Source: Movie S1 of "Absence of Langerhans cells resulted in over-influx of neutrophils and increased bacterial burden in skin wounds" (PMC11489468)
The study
The authors wound the back skin of mice and ask what Langerhans cells, the resident dendritic cells of the epidermis, do during wound healing. They compare mice with and without these cells, and image the cells in reporter mice.

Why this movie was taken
It is part of the description of Langerhans cell behaviour at the wound edge. The mouse is Langerin-EGFP, so Langerhans cells in the epidermis are green. A small full-thickness wound was made in the back skin with a 23-gauge needle, and two-photon imaging began 5 h later. No bacteria label is described for this movie. Single panel; one frame every 40 s; stated display rate 8 frames/s. Methods give a 25-30 µm depth range in 1.5 µm steps. Scale bar 10 µm. White arrows mark two sites chosen by the authors. The printed clock reads 0:12:40 in the first supplied frame and 0:00:00 in the last, so the clip may loop or run out of order; follow the clock.

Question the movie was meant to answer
Do the cell bodies and processes of Langerhans cells near a wound move or change shape over time, and if so, how?

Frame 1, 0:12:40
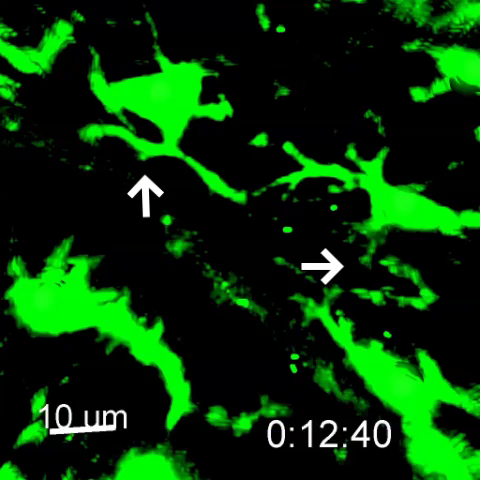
Langerhans cells are the resident dendritic cells of the epidermis, anchored among keratinocytes, which are unlabelled here and fill the dark spaces. In this mouse EGFP marks langerin-expressing cells, showing their bodies and processes. In intact skin, they are known to stay largely in place, spreading dendrites between keratinocytes to sample antigen. Actin drives dendrite extension and retraction, and E-cadherin helps hold the cells to their neighbours. Injured keratinocytes release ATP, cytokines and other danger signals that could change both behaviours. The experiment asks whether, about 5 h after a needle wound, these cells migrate, remodel their dendrites, or both.

At this clock time the cells are branched rather than rounded up. At one arrowed site, a broad cell body sends out a stalk that splits into two arms, one ending in a swollen tip, which is probably a site of active remodelling. Its other arm nearly reaches a neighbour's dendrite, though contact is not evident. Another cell has a thick, curved extension over 20 µm long, bristling with short protrusions. Near the second arrow, fine processes from different cells approach a looped segment whose parent cell is unclear. Such elongation may suggest polarization, but one frame cannot show movement or direction, and the wound edge is not identifiable.

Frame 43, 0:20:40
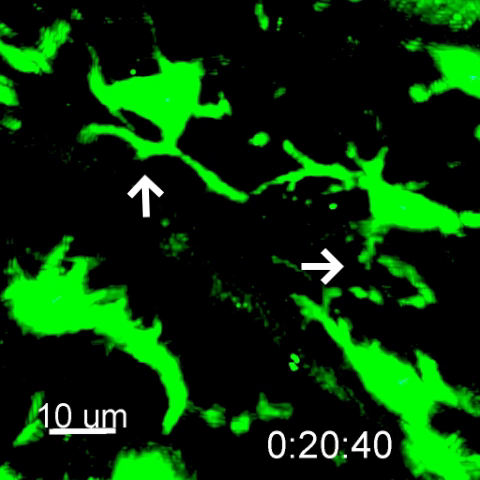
Over these eight minutes the Langerhans cells hold position and keep their main branches, while their finest processes are remodelled. No cell body moves appreciably, so this interval shows no directed migration, and the cells probably remain anchored among the keratinocytes. The swollen arm at the first arrow barely changes, which weakens my guess that it is a site of active remodelling.

The clearest change is beside the second arrow, where the lower limb of the looped process thins step by step and loses its fine link at 0:14:40, leaving a gap of about 2 µm that persists. Local retraction or thinning, probably through actin turnover, could explain this, but so could a strand slipping out of the imaged depth; the viewing angle is also still settling until about 0:17:20. The process hanging from the cell above looks fuller, but its signal waxes and wanes, so steady growth is not established. Between the two upper cells, a thin beaded strand nearly spans the gap between facing dendrites and flickers from frame to frame; fusion or signalling cannot be inferred from that.

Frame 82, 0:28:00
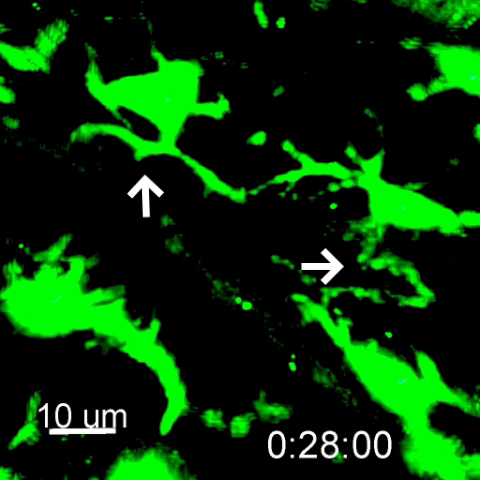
The Langerhans cells are still remodelling their fine dendrites while their bodies stay put, and at the second arrow the change is now towards linkage. The process hanging from the upper cell is separated from the looped segment by about 1 µm until 0:24:40. By 0:25:20 the loop's near end has brightened and advanced about 1 µm to meet it, and the two stay joined in every frame to 0:28:00. Below, an isolated fragment links to a short branch of the lower cell in some frames and not in others, so that connection is intermittent. The gap between this fragment and the loop has narrowed but is not clearly closed.

The loop may therefore be a dendrite of the upper cell, or two cells' tips may be touching. Actin-driven extension of the loop's tip is probable, though a thin strand returning to the imaged depth would look similar. Apposition does not show fusion or exchange.

At the first arrow, the arm's tip wavers by about half a micrometre without a net advance, so nothing is growing there yet.

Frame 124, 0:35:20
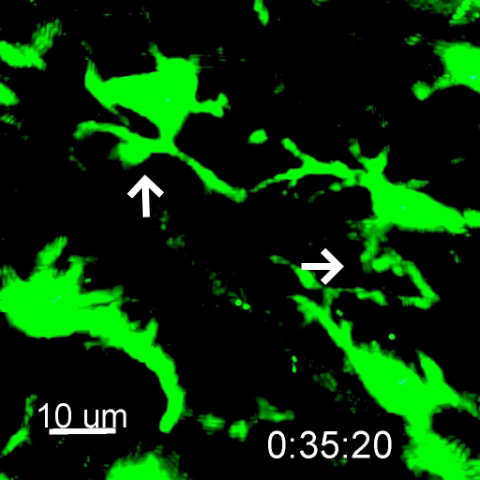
The Langerhans cell at the first arrow is building a new protrusion from its dendrite fork while its body stays anchored. A small nub at 0:28:00 bursts outward by 2-3 µm in about two minutes and is a rounded knob by 0:30:00. It then nearly pauses until about 0:34:40, and is a broad lobe with a ragged edge, roughly 5 µm across, by 0:35:20. Its sudden start at one spot, with the cell body and neighbouring branches unchanged, favours real outgrowth over a focus shift, probably by actin assembly with cytoplasm flowing in. This puts active remodelling at the base of the arm, not at its tip.

At the second arrow, the loop's near end, joined to the upper cell's process, thickens into a bead about 2 µm thick, a second swelling on a dendrite. To its side, a faint spot brightens into a separate bead by 0:30:00, and by 0:35:20 it merges with a thin strand into one process lying close to the lower cell's branch. That could be a dendrite filling with cytoplasm or rising into the imaged depth; its parent cell is uncertain. Meanwhile a dendrite of the neighbour beyond the first arrow's cell fades, so some signal is leaving view as swellings appear. The loop's lower gap remains open.

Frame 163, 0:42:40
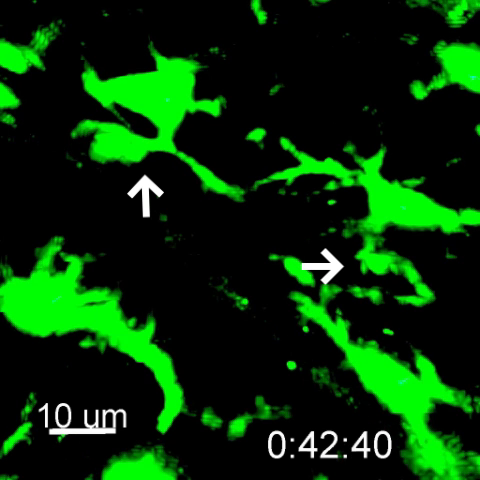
The Langerhans cell at the first arrow keeps pushing out its new lobe, now along its neighbouring arm rather than in all directions. The lobe's far edge advances about 3-4 µm between 0:35:20 and 0:40:00, roughly 0.7 µm per minute, then stalls, while its base stays at the fork and the cell body does not follow. This is directed protrusion by an anchored cell, probably driven by actin assembly with cytoplasm filling in behind. By 0:42:40 lobe and arm largely share one outline, though overlap in depth could look the same as two branches merging. Whether it points toward the wound cannot be told.

At the second arrow, the loop's near end keeps swelling where it joins the upper cell's process, from about 2 to more than 3 µm thick, so the two arrowed sites are enlarging at the same time. The bead beside the lower cell's branch has become compact and thicker. The strand from that branch is joined only in some frames, so that link stays unstable, and the lower gap remains open. The neighbour's dendrite beyond the first arrow's cell continues to fade, which may be withdrawal or a loss from the imaged depth.

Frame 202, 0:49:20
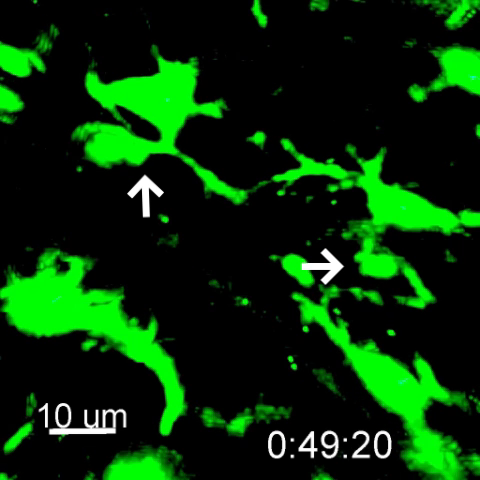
The Langerhans cells continue to swell locally at the second arrow, while the first arrow's outgrowth slows. Where the loop joins the upper cell's process, the thickening of more than 3 µm present at 0:42:40 rounds out into a solid knob roughly 6 µm long and 4 µm thick by 0:49:20, while the cell body stays put. Steady growth favours cytoplasm moving into a remodelling dendrite, probably with actin assembly, although material rising into the imaged depth could add to it. The knob's continuity with the process strengthens the idea that the loop belongs to the upper cell.

At the first arrow, the lobe creeps only about 1 µm farther along its arm. The facing dendrites of the two upper cells are still spanned by the flickering beaded strand seen since the early frames, which may be contact or overlap. Below, the lower cell's strand joins and breaks repeatedly and the loop's lower gap stays open. The lower cell's body has begun to narrow in view, and the part beyond its neck dims. That could be withdrawal of cytoplasm, or the cell slipping out of the imaged depth, and the same depth change could contribute to swellings elsewhere.

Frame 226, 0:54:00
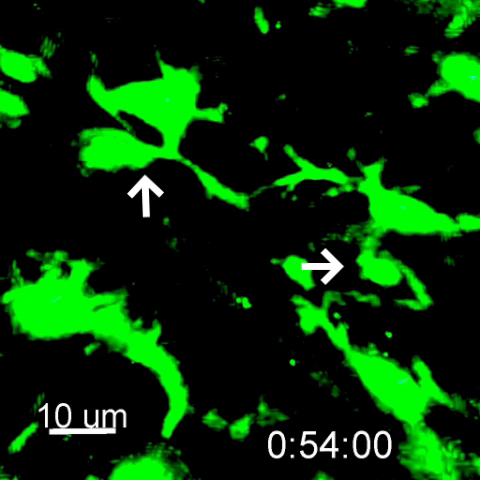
The Langerhans cell below the second arrow now starts a swelling of its own. On the side of its leading branch, just behind the tip, a small flange fills from about 0:50:40 and is a solid lobe about 3 µm thick by 0:54:00. It resembles the earlier swellings at the arrows, so local dendrite filling is recurring on a different cell. At the same time this cell's body loses roughly a tenth of its visible area and its neck fades, so cytoplasm may be moving into the lobe, or the cell may be shifting through the imaged depth.

The cell at the first arrow has nearly finished merging its lobe with the neighbouring arm, so the fork now carries one club-shaped process. The lobe's far edge gains about another 1 µm relative to the cell body, which qualifies my view that its outgrowth was slowing to a stop. The two upper cells shift together by about 0.7 µm while the lower cell hardly moves, which is tissue deformation or drift; no cell body migrates. At the second arrow, the knob becomes rounder and only slightly larger. The beaded strand between the upper cells persists without proving contact.

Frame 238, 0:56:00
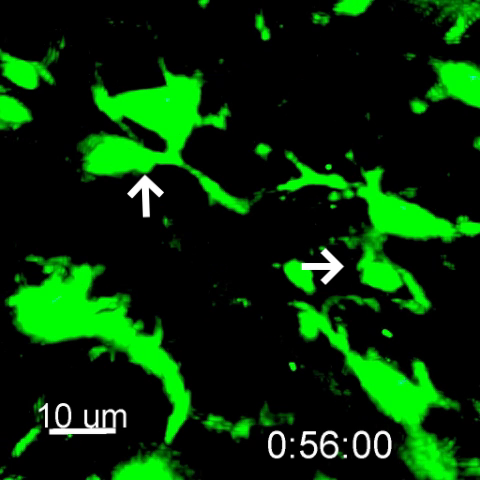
The Langerhans cells keep their overall arrangement over these two minutes, and the two arrowed swellings persist as dendritic thickenings on anchored cells. At the first arrow, the club-shaped process keeps its length relative to the cell body, so its slow creep is not detectable here. At the second, the knob remains about 7 by 4 µm and joined to the loop. The new lobe on the lower cell's branch fills a little more and is still the most active site. The upper cells shift together by roughly 1 µm or less, consistent with tissue drift rather than migration.

The thin connections are less durable. The strand between the two upper cells' facing dendrites fades to faint, separated beads at 0:56:00, but it was well filled 40 s earlier, so this is flicker in a strand near the limit of detection and not evidence that a contact has been lost. The lower cell's strand is likewise broken at 0:55:20 and a continuous arc at 0:56:00, too quick to read as retraction and regrowth.

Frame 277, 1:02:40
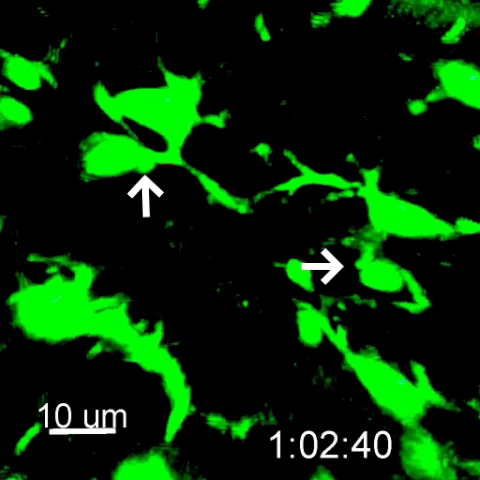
The lower Langerhans cell makes the main change, enlarging the lobe on its branch into a solid bulb about 6 µm long and 3-4 µm thick by 1:02:40, while its body stays in place. The cell body narrows further and its neck almost disappears from view, losing about 15% of its visible area. Cytoplasm moving from body to bulb would fit, but three cell bodies lose 3-6% of their visible area in the same 40 s just before 0:58:00. A shared step like that points to a slight change in imaged depth, which could hide parts of cells without any biological withdrawal.

The strand between the upper cells' facing dendrites is back by 0:56:40, brightens around 1:00:00, then is faint or broken again at 1:02:00-1:02:40. It behaves as one fine process that comes and goes from detection, with no net extension and no proof of contact or exchange. The bead beside the lower cell's branch does not grow, and the nearby arc joins and fragments. Both arrowed swellings persist, the knob perhaps still enlarging very slowly, so they are lasting thickenings while a new one forms elsewhere.

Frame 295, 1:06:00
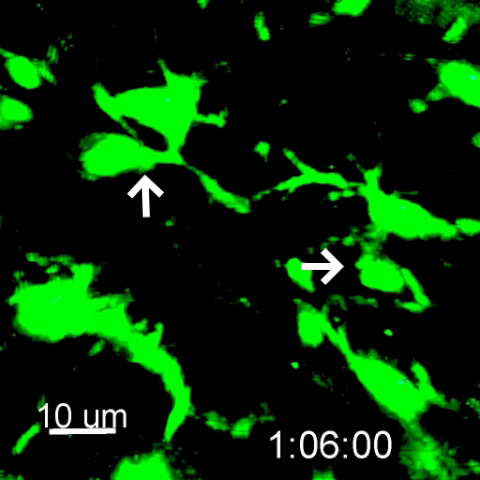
The Langerhans cells are in a quiet spell: over these 3 min 20 s no cell body moves and no dendrite clearly advances or withdraws. The club-shaped process at the first arrow, the knob at the second and the bulb on the lower cell's branch keep their size and their attachments. The arrowed swellings built up over many minutes and then held, so they are more likely lasting dendritic thickenings than brief pulses of cytoplasm. What maintains them, perhaps a stabilized actin network or something held inside, cannot be seen here. The narrowing of the lower cell's body also stops.

The beaded strand between the upper cells' facing dendrites remains faint and breaks in some frames, without showing exchange. The bead beside the lower cell's branch is unchanged, while the arc next to it stays mostly fragmented and the loop's lower gap open. Tiny isolated spots near the lower cell appear, vanish and return between frames, so they are not evidence of shed dendrite fragments.

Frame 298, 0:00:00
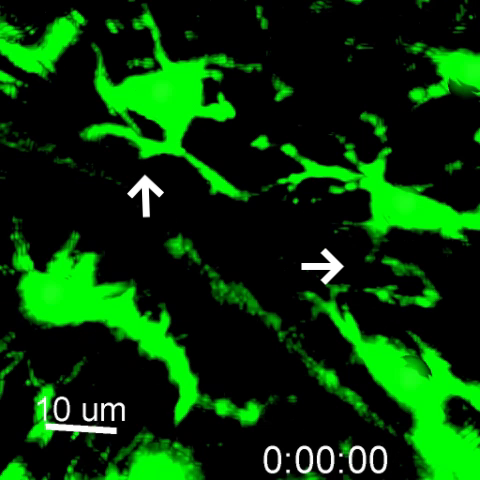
The clock has returned to 0:00:00, so this frame shows the Langerhans cells at the start of the recording, not a sudden collapse of their dendrites. The minutes from here to 0:12:40 are not shown, but the cells have the same neighbours and nearly the same positions in the later frames, while selected dendrites thicken.

At the first arrow, the dendrite fork begins with a slender arm, which later becomes the club. At the second, a thin loop lies about 1 µm from the upper cell's short process, with no knob, and the bead and bulb beside the lower cell's branch are absent. Local actin remodelling with cytoplasmic filling probably builds these swellings. The loop's lower limb is joined at this time, so the link that thinned and broke at 0:14:40 was a connection present from the start, and it did not return.

The first arrow's cell also starts with longer, brighter fine dendrites on its opposite side, and a long faint strand runs past the lower cell. Both fade later. Retraction could explain the dendrites, but the shared loss, with this view's tilt, also fits a slow change in imaged depth. The upper cells' facing dendrites begin almost touching, so their near-contact is old.

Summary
Langerhans cells stay anchored among unlabelled keratinocytes and survey the epidermis through dendrites. From 0:12:40 to 1:06:00 on the clock, in a recording begun about 5 h after wounding, these cells kept their bodies in place while reshaping selected dendrites; the only earlier view is 0:00:00. There the first arrow's cell has a slender forked arm, and a thin loop lies about 1 µm from the upper cell at the second arrow. The loop's near end meets the upper cell's process at 0:25:20 and stays joined, thickening gradually into a knob about 6 by 4 µm by 0:49:20. At the first fork a nub bursts out by 2-3 µm at 0:28:00-0:30:00, nearly pauses, advances another 3-4 µm along the arm by 0:40:00 (about 0.7 µm/min), and joins the arm as a club by about 0:54:00. A third bulb forms on the lower cell from about 0:50:40. All persist to 1:06:00. Meanwhile finer dendrites fade and the lower cell's body narrows. Actin assembly with cytoplasmic filling probably drives the swelling, but actin is not labelled, and a slow change in imaged depth could contribute.

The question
The cell bodies show no directed migration; their shifts of 1-2 µm fit tissue drift, with some deformation between cells. The processes do change shape: selected dendrites extend locally and thicken into bulbs that last 10-20 minutes or more, while fine strands flicker. The paper's legend describes the arrowed dendrites as protruding with a wrapping maneuver. A lobe closing against its curved arm and a knob filling inside a loop fit that description, but no wrapped target is labelled. Comparing 0:24:00, 0:35:20, 0:49:20 and 1:02:40 shows this best. Sessile bodies with moving dendrites are also known from skin without a wound (PMC2583051, PMC9564058), so stillness is not a wound effect. The movie answers clearly that dendrites remodel while bodies stay put, for this field and hour. It answers only partly how this relates to the wound: the edge is not identifiable, there is no unwounded comparison, and slower migration could be missed. The view at 0:00:00 is tilted and is still settling until about 0:17:20, so small early length differences are unreliable.

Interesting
1. Swelling recurs at separate sites and times: the two arrowed sites and the nearby bead from about 0:25-0:30, and the lower cell's branch from 0:50:40, reaching about 6 by 3-4 µm. A shared tissue signal could trigger these bulbs; the recurrence is fairly sure, the cause is not. Test: image F-actin and calcium together while blocking ATP receptors, with unwounded controls.

2. Signal is lost as bulbs appear. The first arrow's cell and a neighbour lose fine dendrites, and the lower cell's body loses over a third of its bright area, mostly after 0:40. Redistribution of cytoplasm is possible. But a long faint strand fades too, and three bodies lose area in the same 40 s near 0:58:00, so a depth shift is at least part of it. The sudden, local start of the first lobe is hardest to explain that way. Test: full untilted volumes with a fixed depth reference and a membrane reporter.

3. The bulbs may hold ingested material. Zebrafish Langerhans cells usually contact debris with one long dendrite while retracting others (PMC12516128), which resembles this pattern. The bulbs look solid, but saturated signal could hide vacuoles, so this is a guess. Test: lower-gain imaging with labelled keratinocyte membranes and a lysosome marker.

